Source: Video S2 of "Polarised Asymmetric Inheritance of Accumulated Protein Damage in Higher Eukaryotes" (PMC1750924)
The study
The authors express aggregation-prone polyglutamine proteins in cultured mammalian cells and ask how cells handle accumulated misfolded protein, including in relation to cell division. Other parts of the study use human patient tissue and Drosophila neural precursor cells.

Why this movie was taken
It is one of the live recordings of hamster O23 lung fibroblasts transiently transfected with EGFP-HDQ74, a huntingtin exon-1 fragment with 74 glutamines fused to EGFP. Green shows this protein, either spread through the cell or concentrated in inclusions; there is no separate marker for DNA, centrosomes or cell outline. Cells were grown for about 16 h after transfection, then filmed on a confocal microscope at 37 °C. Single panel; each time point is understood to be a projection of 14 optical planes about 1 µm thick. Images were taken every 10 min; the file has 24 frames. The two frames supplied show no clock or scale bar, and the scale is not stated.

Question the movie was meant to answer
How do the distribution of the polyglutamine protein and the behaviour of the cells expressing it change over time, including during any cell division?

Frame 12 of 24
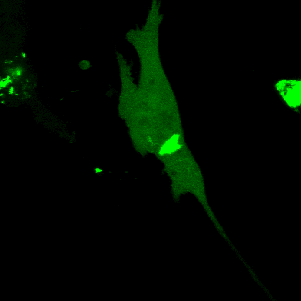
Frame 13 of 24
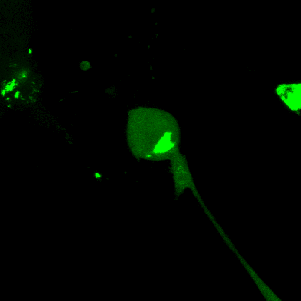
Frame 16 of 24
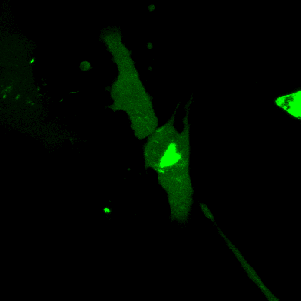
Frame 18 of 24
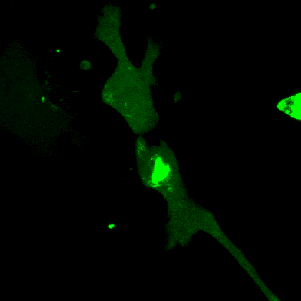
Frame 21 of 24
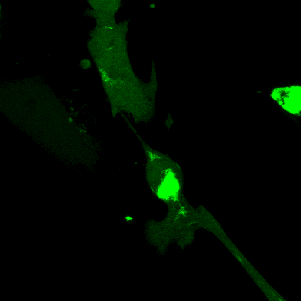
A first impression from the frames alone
Strand-like aggregates appear in both daughters almost together, soon after mitosis. Seen: for about 90 min before division the mother grew one dense inclusion with no other foci, then made a single faint branched structure in frames 10-12. After division the inclusion-bearing daughter shows new specks and strands by frames 15-16, and the sister by frame 17. The two cells therefore change within about 20 min of each other, although only one has the large inclusion. Established knowledge: mitosis reorganizes microtubules, intermediate filaments, nuclear envelope and protein synthesis, and seeds can be smaller than the resolution limit. Inference: mitotic exit may trigger a second, fibrillar mode of assembly, or mitosis may spread tiny seeds from the branched structure to both cells. Alternatively, the mother had simply reached a fibril-forming stage on her own clock, and flattening after mitosis made thin strands easier to see.

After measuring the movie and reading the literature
Extra huntingtin strands begin before cell division
In the one cell filmed here, small extra huntingtin aggregates began before it divided and strands were later seen in both daughters, while in a second filmed cell neither daughter made any, so the movies do not show that division triggers them.

A fibroblast carrying one growing huntingtin inclusion divides, and both daughters later contain small strand-like aggregates. Does leaving mitosis start them? The decisive tests, matched non-dividing cells, arrested cells and photoconversion, cannot be run on these movies, and only one such division is available.

The strands are real in 2 of 2 daughters of this cell. No foci are detected in frames 1-10; a persistent and growing set follows, and a line filter agrees. The first reader's order needs correcting. A branched structure is detected in the flat mother at frame 11, a focus lies beside the inclusion in the round cell at 13-14, and others lie in the attached tail. Extra assembly was therefore under way about 40 minutes before cleavage. The sister's first foci are at frame 17, about 20 minutes after it.

Two measurements favour the first reader. Focus load steps up at frame 17, and such a step fits better than steady growth. And before frame 17 none are found in the sister. The second is a weak negative, because the sister's first faint foci, pasted into mother frames, are usually missed. Later sister strands grow from 9 to 104 pixels, so they are not merely uncovered. Bleaching alone does not explain the falling diffuse signal, if a debris disc is a fair guide.

The closest comparison, S1, does not repeat it. In both daughters of that inclusion-bearing cell no strands are detected in 12 of 12 sampled frames, while strands pasted from this movie are mostly recovered. The four daughters of diffuse cells in S6 and S7 also lack foci, though they test division without an inclusion. One S6 neighbour has specks without being seen to divide, but its past is unknown.

The simplest reading, inferred, is that this mother had already entered a secondary aggregation stage and both halves of her cytoplasm continued. A pure mitotic trigger does not fit the start at frame 11. Acceleration around division, or invisible shared seeds, is not excluded.

The source paper reports secondary inclusions in bearing daughters and new aggresomes in inclusion-free ones, without strands or timing; its figures do not show this cell. The nearest study opened found huntingtin fibrils emerging after the inclusion in cells that were not dividing. What is left as new is one timed example in two sisters.

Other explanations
(1) Visibility: spreading and falling diffuse signal reveal existing strands. For: early sister foci are mostly missed when implanted in the mother. Against: sister focus area rises 9 to 104 px after appearing, so later growth is real. 0.15 as the cause of the apparent onset. (2) Tiny seeds from the early structure reach both daughters. For: structure precedes division; sister follows within 20 min of cleavage. Against: all foci visible before cleavage stay on the inclusion side; seeds unseen. 0.12. (3) Mitotic exit triggers or speeds a second assembly mode. For: step at frame 17 fits better than steady growth, more so than a step at 15. Against: start at frame 11; S1 daughters 0 of 2. A pure trigger is contradicted in this cell; acceleration is not excluded. 0.10. (4) Noise or display artefact: 0 detections in frames 1-10, persistent growing foci later. 0.03.

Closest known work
Nearest opened: PMC4785097: mutant huntingtin exon 1 fibrils absent before and early in inclusion growth and emerging later. Same: inclusion first, thin structures later. Differs: differentiated PC12-type cells, super-resolution, no division. PMC1750924 (opened): same construct and cells, secondary inclusions and de novo aggresomes in daughters, no strand timing. Not opened, abstracts only: PMC3847101 (fibrils co-exist with inclusions), PMC12143881 (ER aggregates cleared through mitosis). Left as new: one example of strand onset timed in two sister cells. None of the 7 searches showed that timing; search covers titles and abstracts only.

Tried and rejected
Unmasked detector gave edge and tail false spots in every frame, replaced (13). First debris-disc tracker lost the disc (13); repeated with local tracking (38). First implant test cut patches too tight (17); repeated (23). A first S1 line-filter run returned nothing (35), apparently out of time; rerun lighter (38). Earlier claim that growth is simply gradual dropped: a step at frame 17 fits better (38). Earlier citation of a check for non-dividing neighbours withdrawn: its crop leaves out the neighbours. S3 specks not measured.

